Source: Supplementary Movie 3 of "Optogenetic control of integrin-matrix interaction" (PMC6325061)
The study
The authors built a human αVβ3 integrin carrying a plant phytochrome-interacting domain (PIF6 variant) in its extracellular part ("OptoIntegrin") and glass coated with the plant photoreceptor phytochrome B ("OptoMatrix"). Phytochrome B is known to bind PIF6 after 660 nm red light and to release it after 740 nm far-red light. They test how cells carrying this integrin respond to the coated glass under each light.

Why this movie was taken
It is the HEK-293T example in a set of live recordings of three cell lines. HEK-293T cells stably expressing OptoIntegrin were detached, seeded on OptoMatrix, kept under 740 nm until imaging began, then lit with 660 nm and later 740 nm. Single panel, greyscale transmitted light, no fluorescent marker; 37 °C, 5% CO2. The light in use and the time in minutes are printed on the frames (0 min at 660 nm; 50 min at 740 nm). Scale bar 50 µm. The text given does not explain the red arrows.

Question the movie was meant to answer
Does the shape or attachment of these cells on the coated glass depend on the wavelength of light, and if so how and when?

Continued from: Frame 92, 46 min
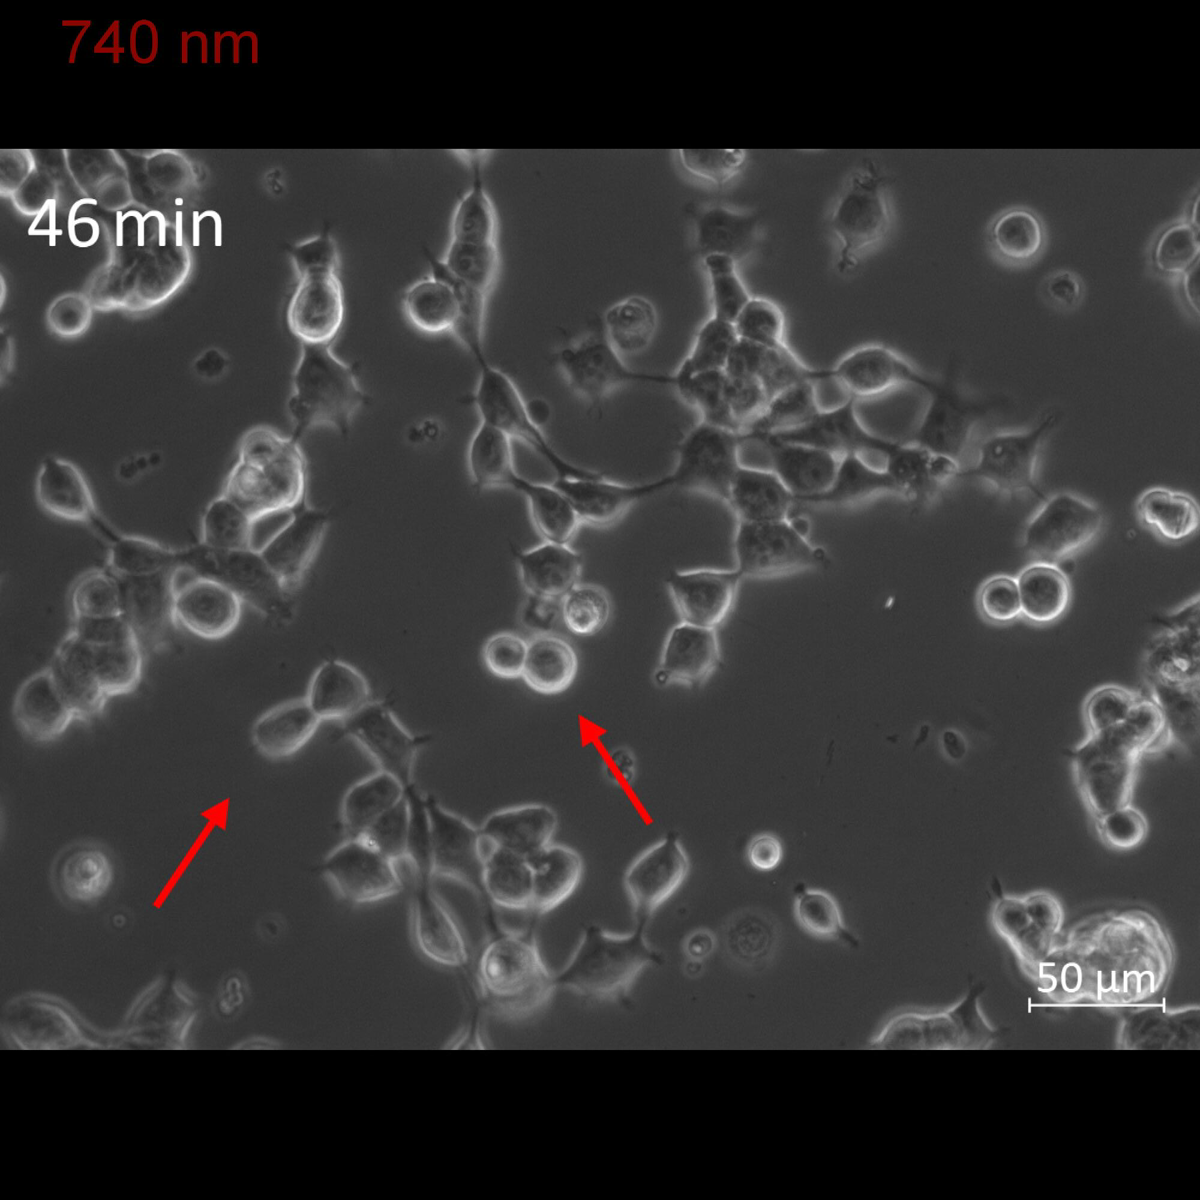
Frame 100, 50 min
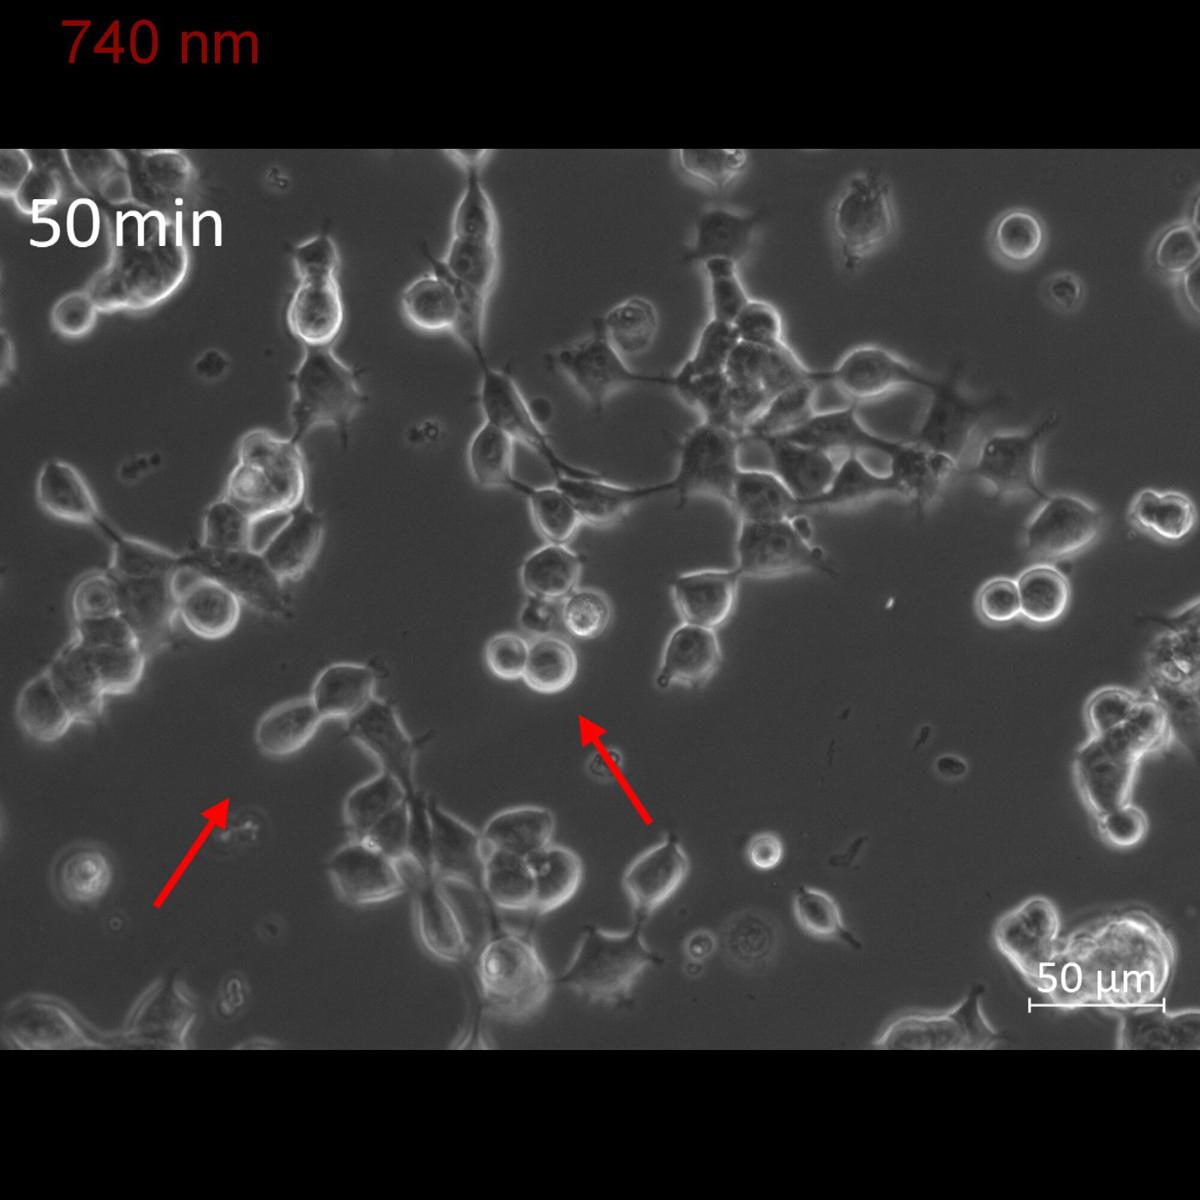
Anchors are still failing, one at a time, after about 25 minutes of 740 nm. The cell just above the round right-arrow pair draws in a corner and becomes rounder with a more continuous bright rim, the left cell of the lower cluster loses most of its spike, and the lobed cell beside the large lower-right clump loses its thin tether. Residual actomyosin tension is probably peeling off the last bonds or retraction fibres.

Cell–cell contacts mostly hold, and the right-arrow pair has not respread. Several stretched or spiky cells barely change, including a pointed cell in the left cluster that keeps its tip, so light-independent grip, perhaps native integrins, probably remains.

Overall, the movie supports wavelength-dependent attachment: spreading begins within about 4 min of 660 nm and approaches its limit by about 20 min, then starts to reverse within about half a minute of the printed switch to 740 nm and is plain within 1–2 min, with a slow, incomplete tail. A second 660 nm cycle and tag-free cells would test this further.

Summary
OptoIntegrin links phytochrome B on the glass to the cell interior, where integrins normally couple to actin. At 0 min nearly all cells are round, probably shaped by cortical tension. Under 660 nm, some begin flattening by about 4 min; fringes and rim spikes follow at 6 min, so actin protrusion is probably engaged. By 10–16 min, concave edges between fixed corners show cells pulling on anchored points, and by about 20 min most are flat and angular. Some spheres stay round, and two of them divide at about 18–22 min. At the switch to 740 nm at about 25 min, many cells begin to pull in together, and the clearest responders lose corners and thicken within 1–2 min. Actomyosin tension, no longer balanced by the released bonds, probably drives this. By 33 min several cells are near-spheres. Slower releases continue to 50 min, while joined cells draw into strands and some spiky cells stay flat.

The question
Yes, with limits: both shape and attachment followed the wavelength. Spreading began within about 4 min of 660 nm and approached its limit by about 20 min (0, 6 and 23 min frames). Rounding began within about half a minute of the printed switch to 740 nm (its first sign is in the last frame still marked 660 nm), was clear at 26–27 min, is plain at 33 min in the right-arrow cells and an isolated upper-right cell, and remained incomplete: across the field only roughly two-fifths of the bright-edge signal lost in spreading had returned by 50 min. The movie answers timing and reversal clearly, but mechanism only partly. Spreading alone could be ordinary settling through native integrins; the prompt, near-simultaneous reversal makes that insufficient. With one cycle, no tag-free cells and no marker, it cannot exclude a general light response or show binding directly. Attachment is inferred from shape.

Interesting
1. New cell–cell contacts outlast the matrix grip. The left-arrow cell is isolated at 0 and 6 min, touches its neighbour by about 13 min and is still joined at 50 min. Cadherin junctions may form within minutes and then resist rounding. I am confident of the contact, unsure of its molecules. Test: image tagged N-cadherin, or remove calcium during 740 nm.

2. Release is uneven. Some isolated spiky cells stay flat while others round fully, so neighbours cannot be the whole explanation. Native integrins, secreted matrix or retraction fibres may hold them. The variation is clear; its cause is a guess. Test: block native integrins, measure OptoIntegrin per cell, and image contacts by TIRF or interference reflection.

3. Two mitotic cells stayed round under 660 nm while most others spread. In other cells, integrins newly bound during mitosis fail to engage actomyosin and spreading is blocked (PMC10104879), so cell-cycle state may override the optical ligand. The lower right-edge daughter was still a sphere at 50 min, but it had only about 4–5 min of 660 nm after cleavage, so its failure to spread may just reflect far-red light. Division is certain, the override tentative with two cells. Test: synchronise cells, image paxillin and extend 660 nm past division.

